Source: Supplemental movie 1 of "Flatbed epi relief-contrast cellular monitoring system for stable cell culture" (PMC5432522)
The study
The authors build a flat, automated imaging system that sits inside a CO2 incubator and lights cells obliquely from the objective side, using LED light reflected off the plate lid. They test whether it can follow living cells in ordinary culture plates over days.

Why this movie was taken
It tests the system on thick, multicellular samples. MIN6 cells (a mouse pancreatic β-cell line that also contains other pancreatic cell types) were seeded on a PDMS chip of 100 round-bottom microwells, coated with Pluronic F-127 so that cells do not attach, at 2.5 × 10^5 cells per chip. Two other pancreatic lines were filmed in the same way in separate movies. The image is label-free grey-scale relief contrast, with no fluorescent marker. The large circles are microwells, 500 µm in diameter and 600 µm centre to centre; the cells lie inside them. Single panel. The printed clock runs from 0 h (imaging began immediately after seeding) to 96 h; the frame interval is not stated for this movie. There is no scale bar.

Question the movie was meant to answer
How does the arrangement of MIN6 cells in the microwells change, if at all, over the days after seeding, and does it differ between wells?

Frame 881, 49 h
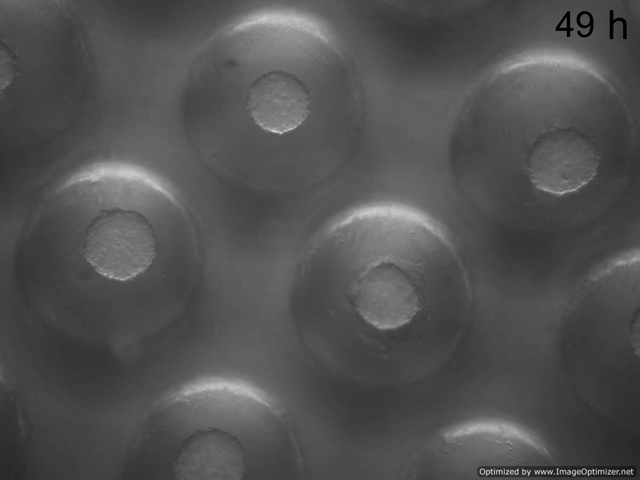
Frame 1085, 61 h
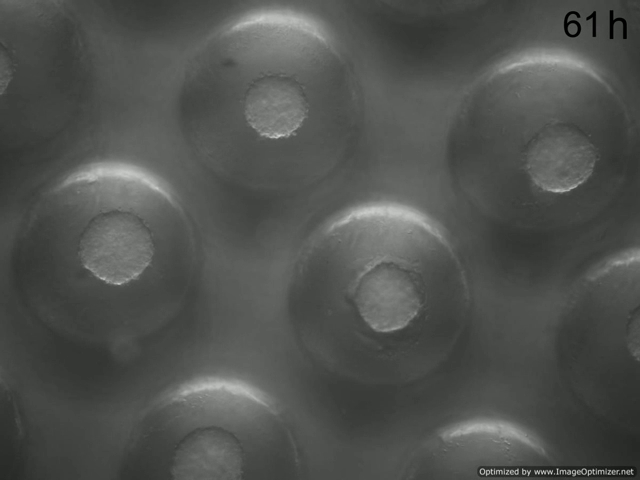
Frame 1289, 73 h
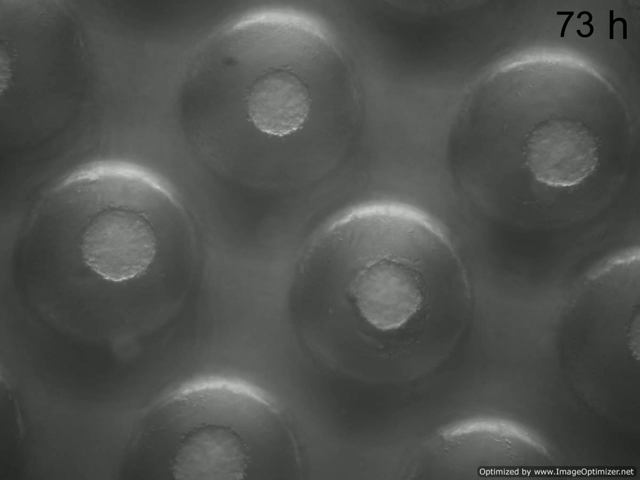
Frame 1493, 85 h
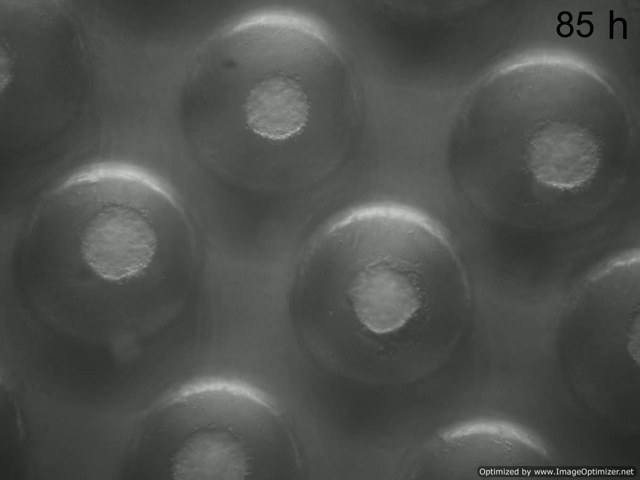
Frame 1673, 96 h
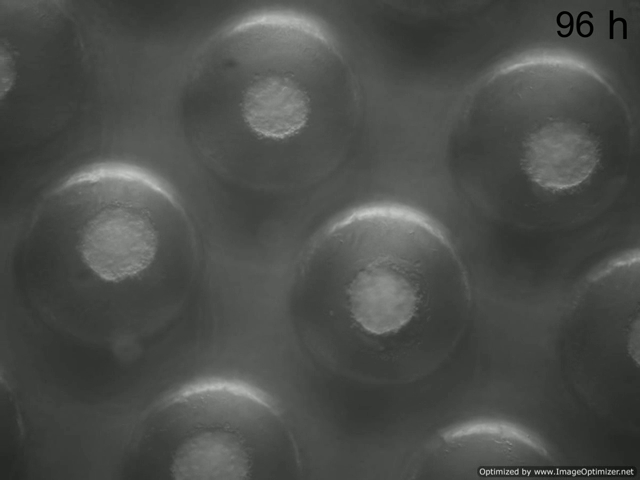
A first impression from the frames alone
Smooth margins become rough and studded with small bodies after about 60 h. The frames show a fairly smooth edge near 55 h turning granular and fringed by 73-96 h, although each aggregate stays whole. This looks like partial reversal of surface compaction. Blebbing, dying or extruded cells, or surface cells with weakened contacts could explain it (inference). Its spread to every well suggests a shared cause such as nutrient depletion or culture age.

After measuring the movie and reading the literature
Smooth beta-cell balls later grow ragged rims
In all four complete wells of one film, balls of mouse insulin-producing cells that were smooth after one day later gained a rim of small attached bodies, each about the size of a cell, while the ball itself stayed whole and slowly widened.

First, what could not be tested. The movie has no focus stack and no marker of death, adhesion or division, so it can show that the margin changes but not why.

MIN6 cells gather into round, smooth aggregates within a day. In 4 of 4 complete wells the rim, nearly even at 25-55 h, carries a fringe of small bodies by 73-96 h. Patchiness just outside the rim, corrected for contrast, rises 2.2-fold in the upper well and 1.4- to 1.7-fold in the other three; a second edge definition agrees in direction in 4 of 4. All come from one field of one chip.

The timing is looser than first stated. Only the upper well rises near 60 h; the others rise near 75 h, and another criterion puts the left well at 39 h. Some values go the other way: the upper index falls in the last hours, where edge tracking fails; the left well dips slightly late by the second index; simple outline measures showed no clear trend; and the centre and right wells were nearly as rough at 16-24 h, before smoothing.

By eye the bodies are about cell-sized, stay on the rim for hours and also sit uphill, which argues against settled debris. Uniformly blurring or sharpening the frames keeps the rise in 4 of 4 wells. Static marks show no common focus trend, though one debris patch sharpened, so focus is disfavoured but not excluded.

MIN6-m9 margins become shaggy in 5 of 5 aggregates by eye, with a measured rise in 3 of 5. PANC-1 shows no fringe in any of 4 by eye; its measured outline could not be trusted. A line-dependent loss of surface cohesion is therefore a reasonable inference, but PANC-1 had a different medium, and the aggregates also widen in 4 of 4 wells, so growth may contribute. Nutrient depletion is untested.

The source calls MIN6 smooth at 24 h, says the other lines dissociate, shows pictures only to 24 h and plots MIN6 widening to 96 h. The late fringe is not mentioned. The nearest paper opened, apparently from the same laboratory, reports tightly packed MIN6 and gapped MIN6-m9 spheroids. What remains is a small unreported detail of a familiar kind. Live/dead and E-cadherin imaging through focus at 48, 72 and 96 h, with and without medium exchange, would decide it.

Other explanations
Surface proliferation as the main cause: 20%. For: 4 of 4 wells widen, as in Supplemental Figure 3. Against: widening precedes the fringe in most wells. No division marker.
Focus or contrast change as the main cause: 12%. For: aggregates brighten and edge contrast rises (upper 30 to 39); one debris patch in the centre well sharpens (1.29 to 2.72), and the upper dust varies (1.70-2.93). Against: the index is divided by contrast; with all frames blurred or all sharpened it still rises in 4 of 4 wells; right-well debris is steady at 0.95-1.21; bodies are discrete tracks. Uniform blurring does not mimic a true focal change, so this is not excluded without a stack.
Settled debris: 5%. For: debris lies in the centre and right wells from early on, and a pale lobe of unknown nature lies under the right aggregate. Against: bodies sit uphill and stay with the rim.
Video compression: 3%. Watermark sharpness is steady at 2.81-3.19.
Within the main class, dying or blebbing cells are about as likely as live loosened cells (30% each). For: late time, small bodies, no medium change stated. Against: few free bodies are seen in the wells, by eye only.

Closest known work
Nearest opened: PMC6372787 (keywords and a 12,000-character section; apparently the same laboratory). Same: MIN6 and MIN6-m9 spheroids in oxygen-permeable PDMS wells; MIN6 tightly packed, MIN6-m9 with gaps, likely weaker attachment. Differs: no time course of margins in the passages read; its figures were not viewed.
PMC5432522 (opened, source): same movie; smooth MIN6 at 24 h, widening to 96 h, MIN6-m9 dissociation; no mention of the MIN6 fringe.
PMC6023212 (opened at keywords): 16 h time-lapse in microwells; circularity varies as cells attach to or detach from spheroids. Different cells, much shorter.
PMC13638198 (opened at keywords): MIN6 spheroids in microwells; no margin change in the passages returned.
PMC6361217 (opening only): E-cadherin and actin in spheroid integrity; not opened.
Left as new: only the delayed fringe on parental MIN6 aggregates, 4 of 4 wells in one movie.

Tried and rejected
Texture segmentation with solidity and perimeter: joined left and centre aggregates to wall features; the upper well was usable and showed no simple trend in that measure. First edge tracker returned no output. Crops in checks cut off the top of aggregates and those in a check were misplaced; corrected in a check. PANC-1 contours failed late. A common onset at 60 h: not supported. Focus as sole cause: disfavoured, not excluded.

